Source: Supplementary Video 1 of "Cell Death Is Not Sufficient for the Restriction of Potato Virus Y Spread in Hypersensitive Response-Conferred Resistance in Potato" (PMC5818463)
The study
The authors examine how cell death relates to virus restriction in the hypersensitive response, a defence in which necrotic lesions form on inoculated leaves. They compare potato cv. Rywal, which carries the resistance gene Ny-1, with its transgenic counterpart NahG-Rywal, which is impaired in salicylic acid accumulation. Lower leaves of 4-week-old plants were dusted with carborundum powder and rubbed with inoculum containing GFP-tagged PVY (PVY N605-GFP).

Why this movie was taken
It follows lesions on an inoculated NahG-Rywal leaf over several days; a separate movie covers cv. Rywal. It is a single colour view of the leaf surface from a Dino-Lite digital microscope. Colours are those of the tissue itself; no fluorescence is shown, so the virus is not visible. The printed label gives the genotype and days post inoculation (dpi), 4 dpi in the first usable frame and 8 dpi in the last. The frame interval and scale are not given.

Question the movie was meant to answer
What happens, if anything, to the size, shape and number of lesions over time in plants impaired in salicylic acid accumulation?

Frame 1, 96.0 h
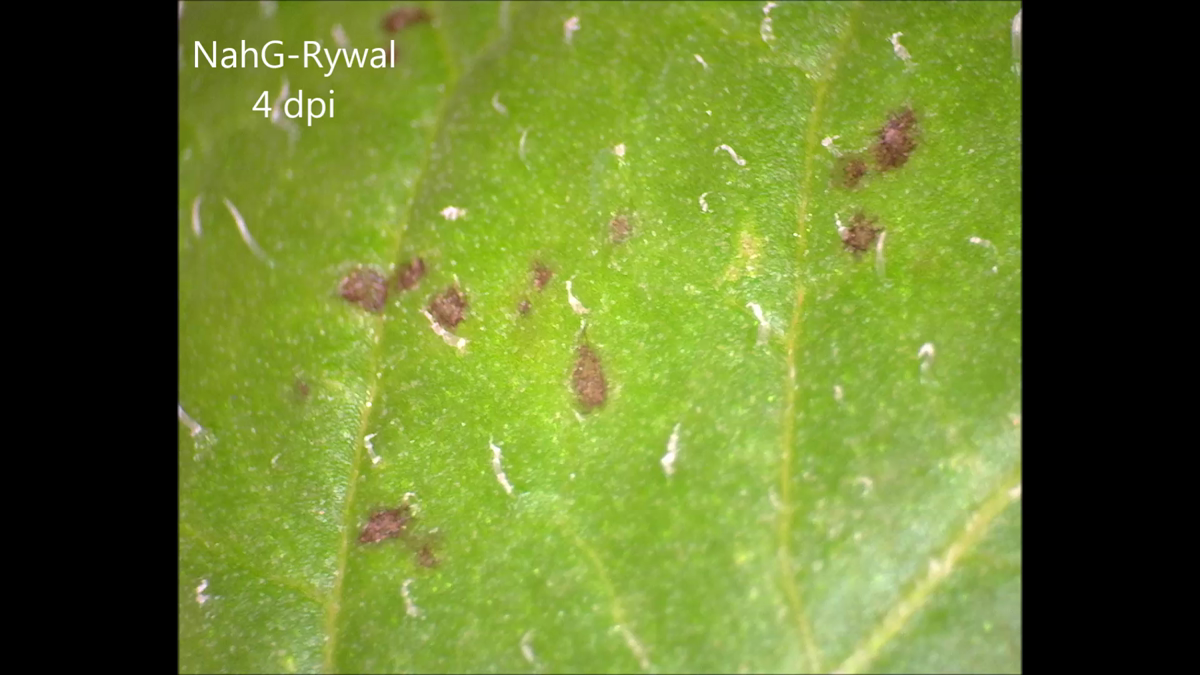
The NahG-Rywal leaf has already recognised the virus and is killing patches of its own cells: at 4 dpi roughly a dozen separate necrotic lesions lie in otherwise green lamina. Each probably traces back to an epidermal cell or small group of cells that PVY entered through an abrasion wound. From such a cell, potyviruses replicate and move through plasmodesmata into neighbouring epidermis and mesophyll, and if they reach the phloem they can spread systemically. In Ny-1 potato, recognition triggers the hypersensitive response, in which infected cells collapse and their oxidised phenolics darken. Salicylic acid normally amplifies this defence, but the NahG enzyme converts it to catechol, so the movie asks whether lesions stay bounded without that signal.

Cell death itself clearly does not need normal salicylic acid accumulation. The lesions range from faint specks to broad patches, suggesting that foci started at different times or expanded at different rates. Some have ragged margins, one tapers to a thin point, and several lie close together beside veins, where they could merge. A pale patch near one vein has lost chlorophyll without darkening; it may be an early lesion or unrelated damage. Live virus could extend beyond the dead cells, but that is not visible here.

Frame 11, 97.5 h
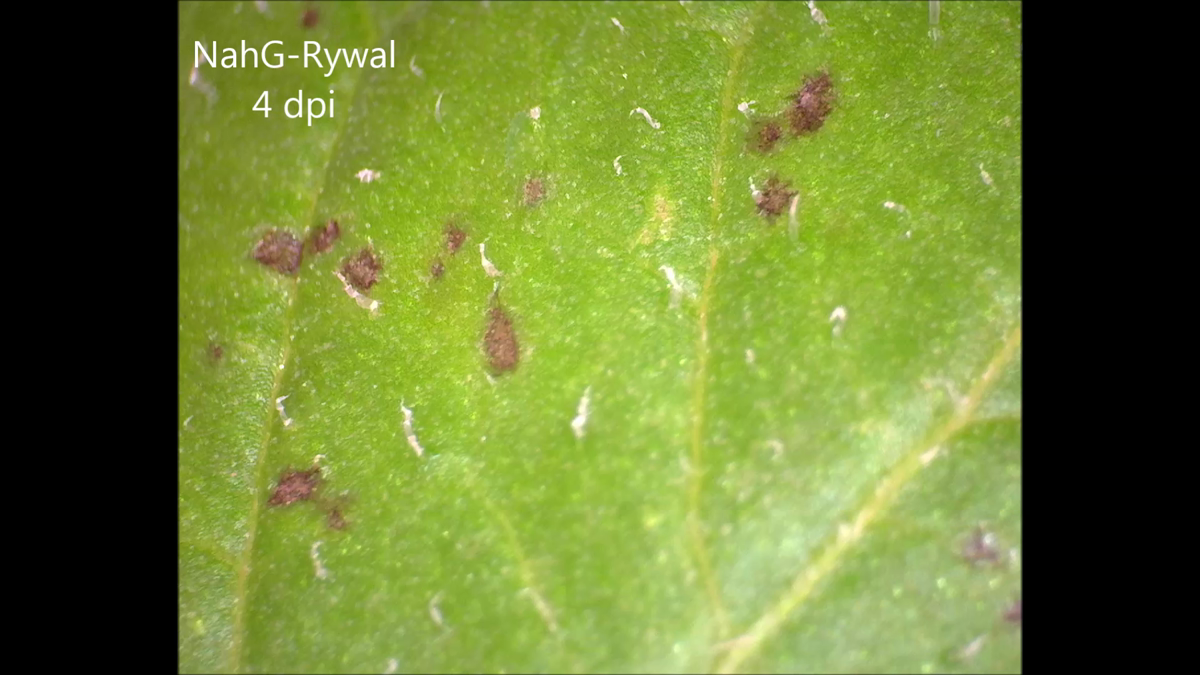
The leaf is holding its lesions almost steady over this short interval. The same necrotic patches keep their outlines and spacing, neighbouring pairs beside the veins remain separate, and no new patch appears in the tissue visible in both frames. The two dark lesions beyond the large oblique vein came into view as the leaf shifted, so they are not new cell death.

Several lesions look slightly darker, including the faint one in mid-lamina. Continued oxidation of phenolics in dead cells could cause this: lesion interiors dim by about a tenth, while the lamina brightens in some places and dims in others. Focus and light also changed a little with the shift, so this is weak evidence. The pale patch by the vein has not turned necrotic.

This stability does not show that the virus is contained. An expanding lesion needs PVY to enter and replicate in fresh cells, which must then collapse, and about an hour and a half is probably too short for that to show at the margins. Any effect of low salicylic acid should emerge over the coming days.

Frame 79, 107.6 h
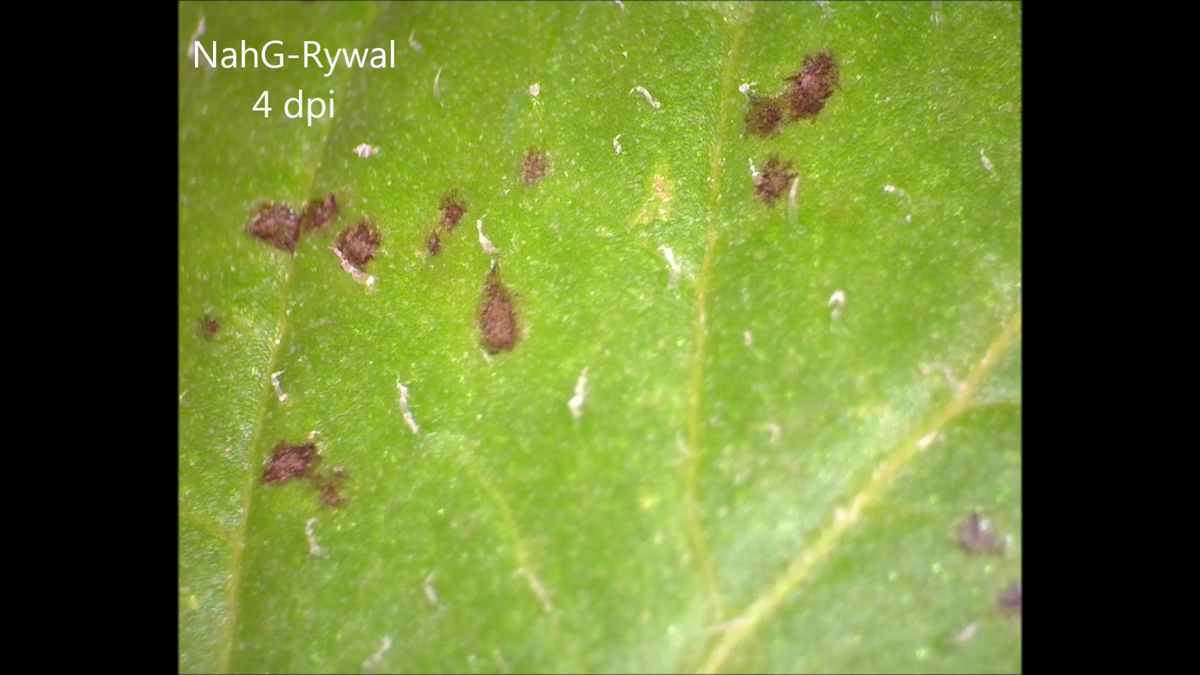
The death zone is now creeping outward from established foci, so the earlier standstill was a matter of too little time. Over about ten hours the smaller lesions gain most visibly: beside the central vein, the minor lesion has widened until its margin meets its larger neighbour, and the gap in the lower pair near the left vein is filling with browned tissue. The small mid-lamina lesions are also broader and darker, while the large tapered one changes little. The lamina has not darkened with them, so lighting alone is an unlikely explanation.

Growth is gradual and confined to lesion edges, as expected if PVY passes through plasmodesmata into adjoining cells that then collapse. Some of the browning could instead be delayed death of cells infected earlier. Where two foci meet, the cells between them may be invaded from both sides.

No new lesion is evident in the shared tissue, and the pale patch remains non-necrotic. Without the Rywal comparison, this growth cannot yet be attributed to low salicylic acid.

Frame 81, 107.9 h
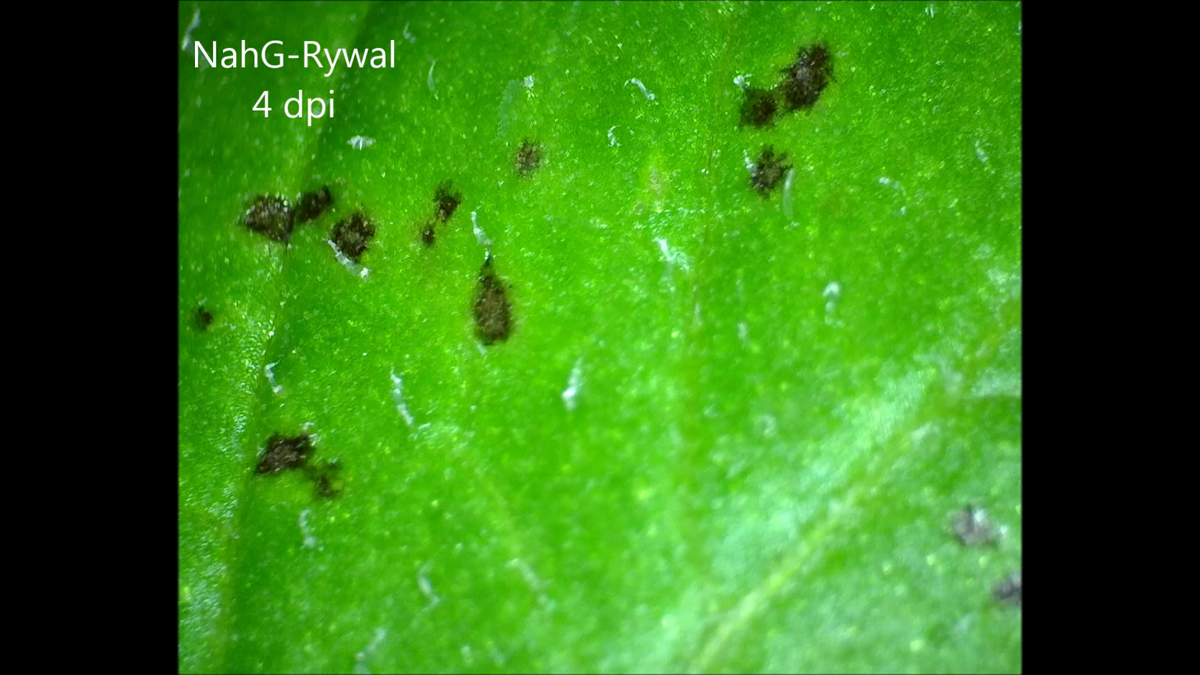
The lesions hold steady over these few minutes: neither cell death nor recovery is visible. The necrotic patches keep their outlines and spacing, the narrow bridges between neighbouring foci are unchanged, and no new focus appears. The abrupt blackening of the dead tissue and vivid greening of the lamina affect the whole leaf at once, so they reflect a change in illumination or colour balance, not a burst of phenolic oxidation or chlorophyll synthesis. The pale patch has likewise faded without evidence of regreening.

This weakens my earlier use of darkening as support for lesion progression; the widened margins remain the better evidence. Any virus movement or early collapse at those margins is too slow, or too inconspicuous, to register here.

The tapered lesion's point meets the base of a leaf hair. Hairs broken by rubbing can admit virus, so this may have been an entry site, but many other hairs here have no lesion.

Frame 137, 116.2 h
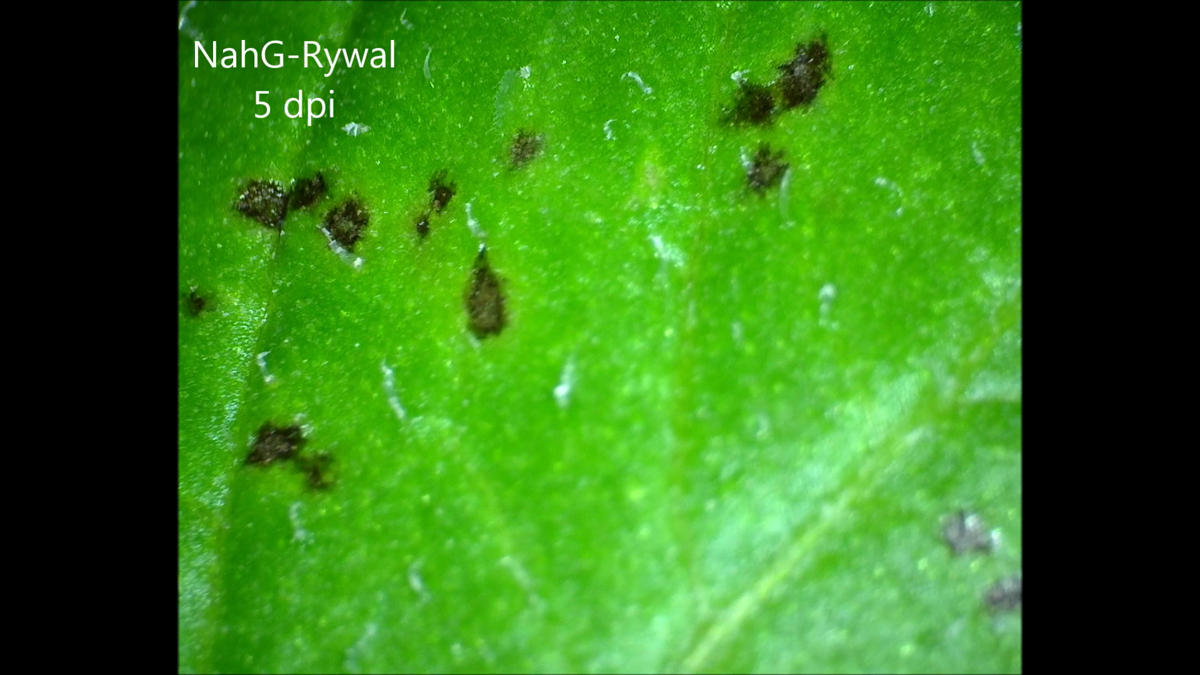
The leaf is still enlarging existing death zones, unevenly and mostly late, rather than starting new ones. Margins are nearly static until about 112 h; then the necrotic area begins to rise, reaching about 2.5% per hour by the end. Beside the central vein, the minor lesion of the upper pair extends a ragged browned edge toward the vein, and its larger partner gains slightly. The small faint lesion in upper mid-lamina gains most for its size. The tapered lesion changes little beyond a darker neck toward the hair base, and the three near the left vein barely change.

Such patchy advance fits PVY reaching some neighbouring cells sooner than others, with collapse following cell by cell. Delayed death of cells already infected would look the same. The edge approaching the vein matters because phloem lies there, but the movie cannot show whether virus has reached it.

The separate foci persist and the pale patch stays non-necrotic, making it less likely to be an early lesion. Growth continues with salicylic acid impaired, but its cause still needs the Rywal comparison.

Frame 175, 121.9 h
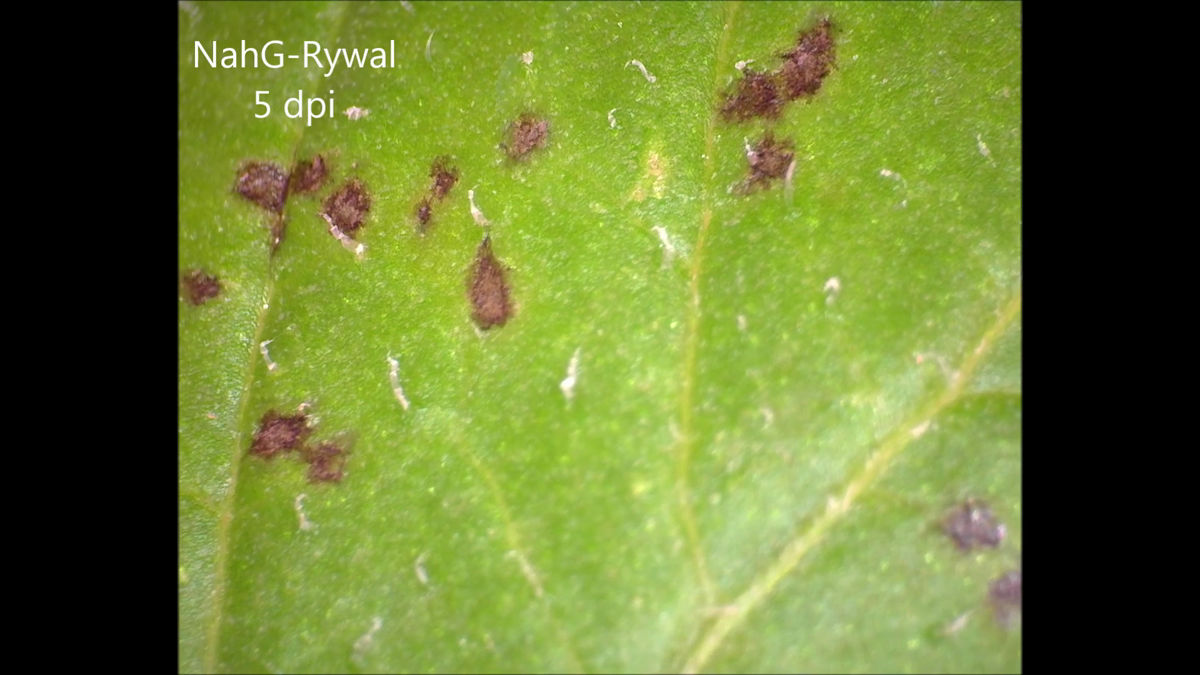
Cell death has quickened and is now following a vein. Necrotic area grows by about a quarter in under six hours, against a tenth in the preceding eight, and fastest in the first two to three hours. Below the lesion pair straddling the left vein, a thin brown streak darkens and lengthens, so the dying cells lie along the vein's course and not just around a rounded focus. PVY may be moving between the elongated cells over or around the vein and killing them as it goes. Phloem entry is possible but not shown, and delayed collapse of cells infected earlier would look similar.

Other foci advance together. The smaller partner of the lower-left pair fills in and darkens, the upper mid-lamina lesion broadens by about half, and the lowest lesion by the central vein gains a ragged edge toward that vein. The lighting changes abruptly just after the interval begins, but the growth after that change is gradual, so it is real.

No new separate focus is evident, and the pale patch remains yellow without browning. Low salicylic acid permits this continued spread, but Rywal is needed to show whether it causes it.

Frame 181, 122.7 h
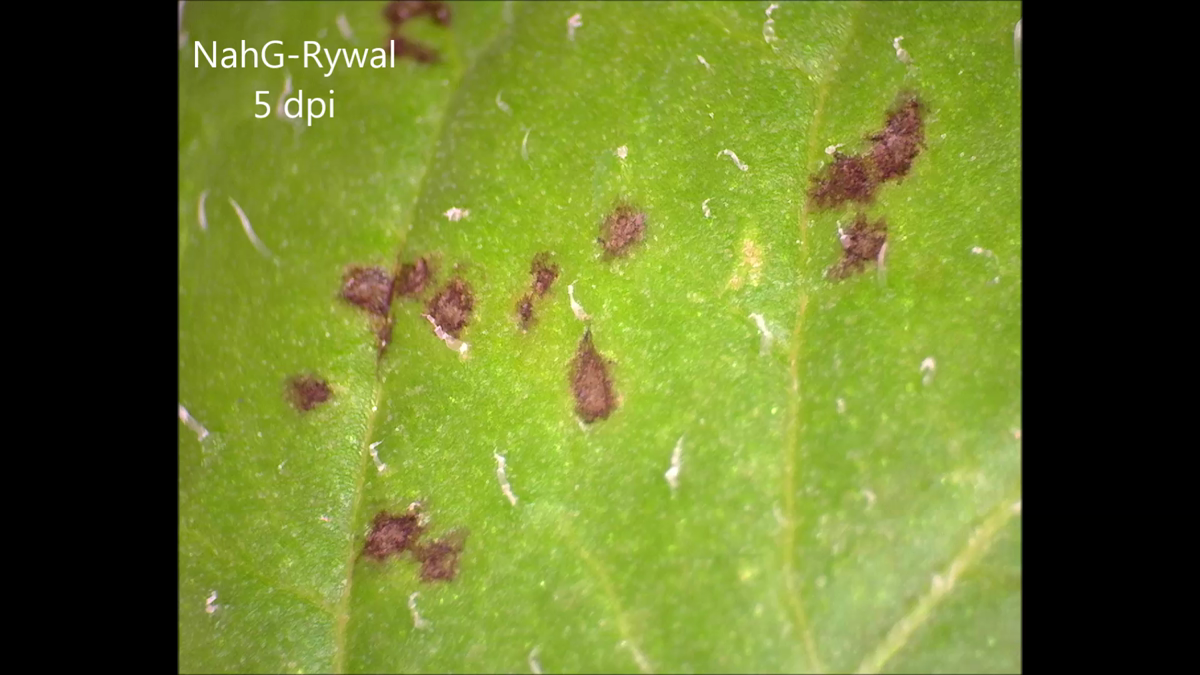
The leaf's death zones gain only slightly across this interval. The lowest lesion by the central vein is a little fuller and the vein-following streak shows a slightly longer thin tip, while the lower-left pair keeps its narrow bridge and the tapered lesion still reaches only to the hair base. The view is repositioned and refocused here, so recording may have paused and the real interval may exceed the labelled 50 minutes. The small gains therefore continue the preceding growth and do not mark a sudden advance.

The dark arc-shaped lesion higher along the left vein is not a new focus, because part of it already stood at the edge of the first view. Its browned arms partly enclose greener tissue, perhaps because two foci are joining or because cell death has spread unevenly around surviving cells.

Several lesions have a thin yellowish rim, clearest around the tapered one. These cells may be losing chlorophyll before they die, or may be stressed bystanders; only later browning there would favour the first. The separate pale patch still has not browned.

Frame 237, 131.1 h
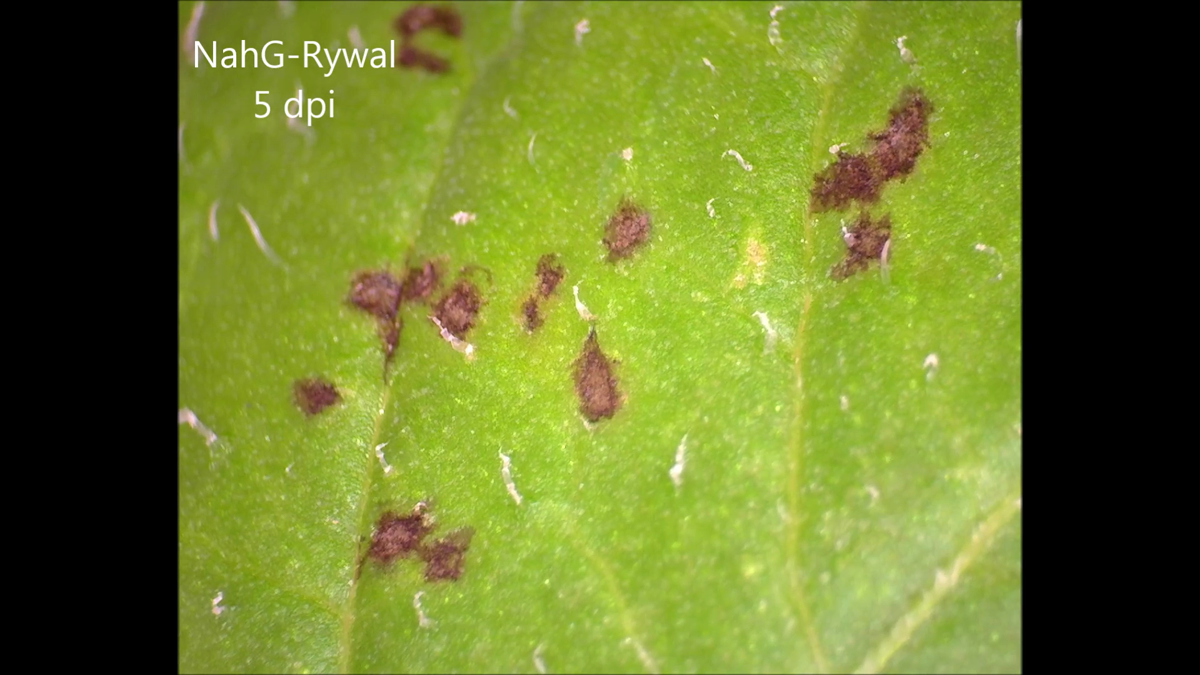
Cell death creeps on slowly, at about 1% of lesion area per hour, and now touches the left vein in two places. The streak below the upper lesion pair has thickened and darkened down to its fine tip with little gain in length, and the larger lesion of the lower pair has reached the same vein, where a short brown line now runs along it. Elongated cells over and around the vein may offer PVY a faster path than the lamina; alternatively, these cells were infected earlier and are only now collapsing. Neither explanation requires virus in the phloem.

Beside the upper pair, a thin, curved brown line, barely hinted at when the interval opens, becomes distinct within two to four hours just beyond the neighbouring lesion. A narrow file of cells is probably dying there, perhaps along a minor vein, ahead of a solid front. The rounded margins elsewhere gain little, although the upper pair by the central vein is slightly more filled in.

The yellow rim around the tapered lesion mostly persists without browning, so its fate is still open. No isolated new focus appears: low salicylic acid leaves spread continuing from existing lesions.

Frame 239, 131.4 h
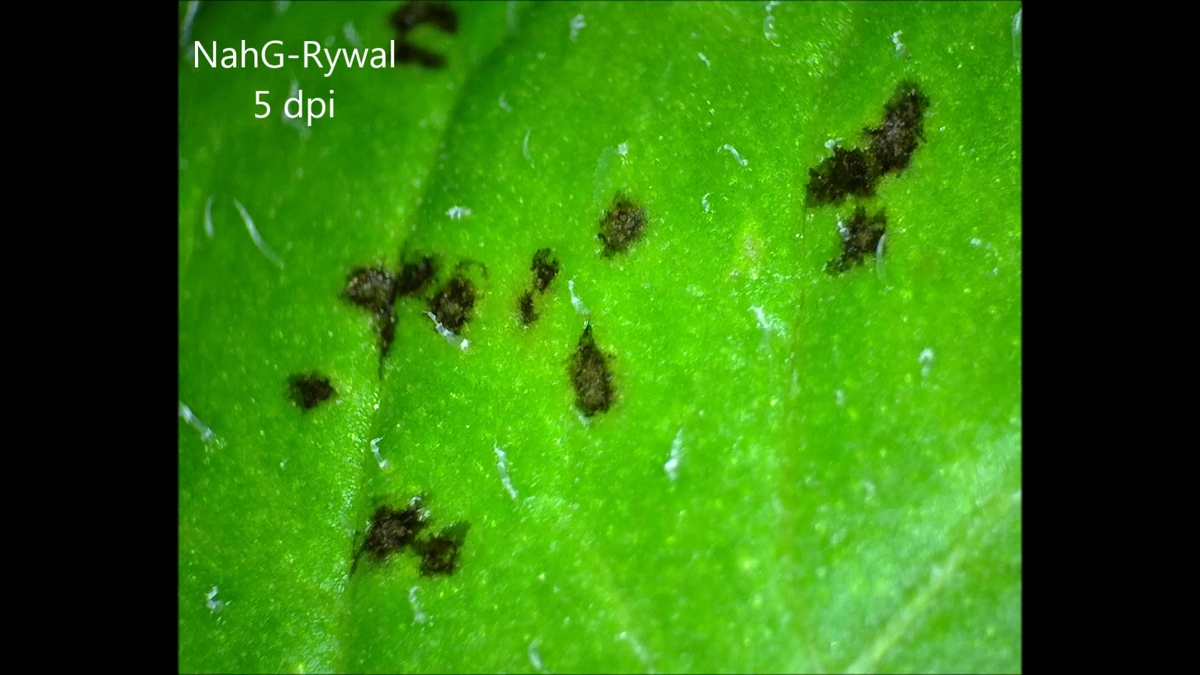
The leaf's lesions hold steady over these roughly 20 minutes, with no visible new cell death. The streak along the left vein ends at the same point, the thin curved line beside the upper lesions is no longer than before, and the foci keep their spacing. The whole leaf turns greener and its lesions blacker at once, so this is another lighting or colour-balance change. The fading of the pale patch is part of it, not regreening.

One margin may show a step before browning. The smaller lesion of the lower-left pair has an angular, dull dark-green corner, present in both frames. Its cells may have lost turgor and leaked fluid into the air spaces before their phenolics oxidise, with minor veins perhaps setting the straight edges. Shadow from sunken tissue is an alternative; later browning of that corner would favour collapse. The yellowish rims around the tapered lesion and the small mid-lamina pair also remain unbrowned.

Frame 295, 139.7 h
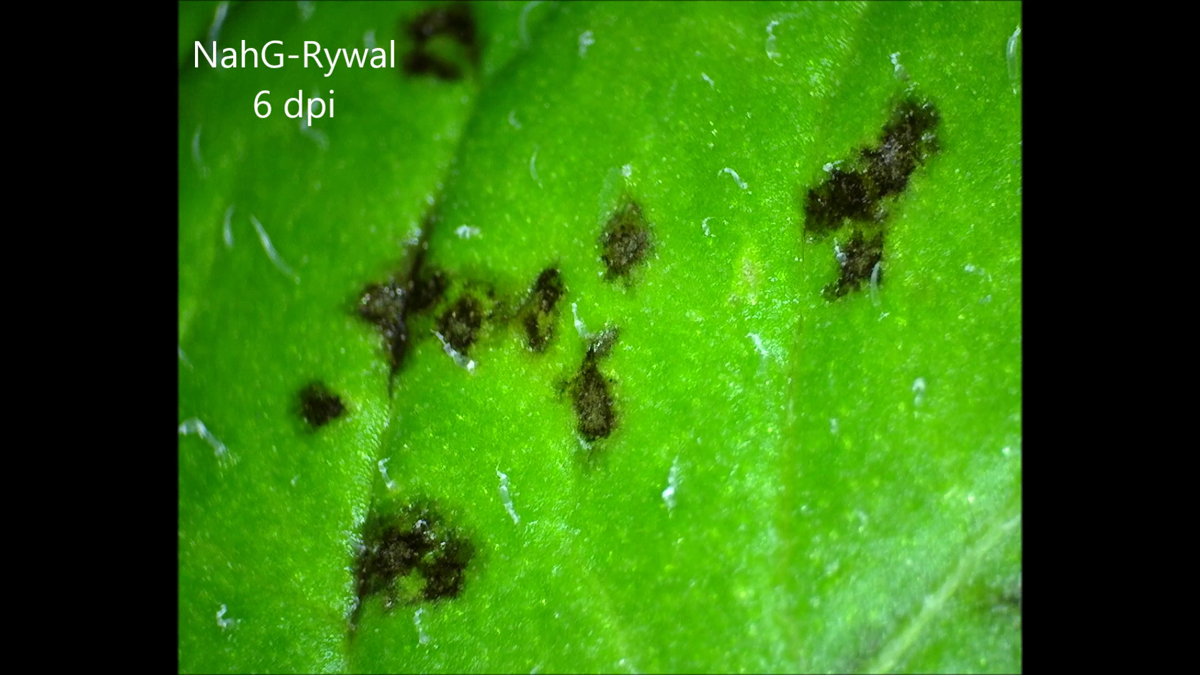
Cell death has shifted from slow creep to a burst across all foci. The margins change little until about 135 h, then over roughly four hours growth climbs to about 9% of lesion area per hour. The lower-left pair fuses around islands of green tissue. The mid-lamina pair joins around a yellow core, and browning bridges toward the lesion beside it. The tapered lesion breaks past the hair base and sends out side prongs, and the upper left-vein streak now extends upward as well. From about 138.5 h, tissue beside the large oblique vein, green until then, also turns dusky: on the far side it borders the edge of view, where an older lesion lay, but the patch on the near side has no visible source.

Near-simultaneous collapse at separate margins is hard to explain by fresh virus entry into each cell, so many of these cells were probably infected hours earlier and are only now dying. A leaf-wide trigger, such as a light or temperature cycle, could synchronise them, but that is a guess.

The dull angular corner has browned, favouring collapse over shadow. Part of the yellow rim around the mid-lamina pair has browned too, so some yellowing does precede death, while the separate pale patch still has not. Distinct lesions are becoming fewer as they merge.

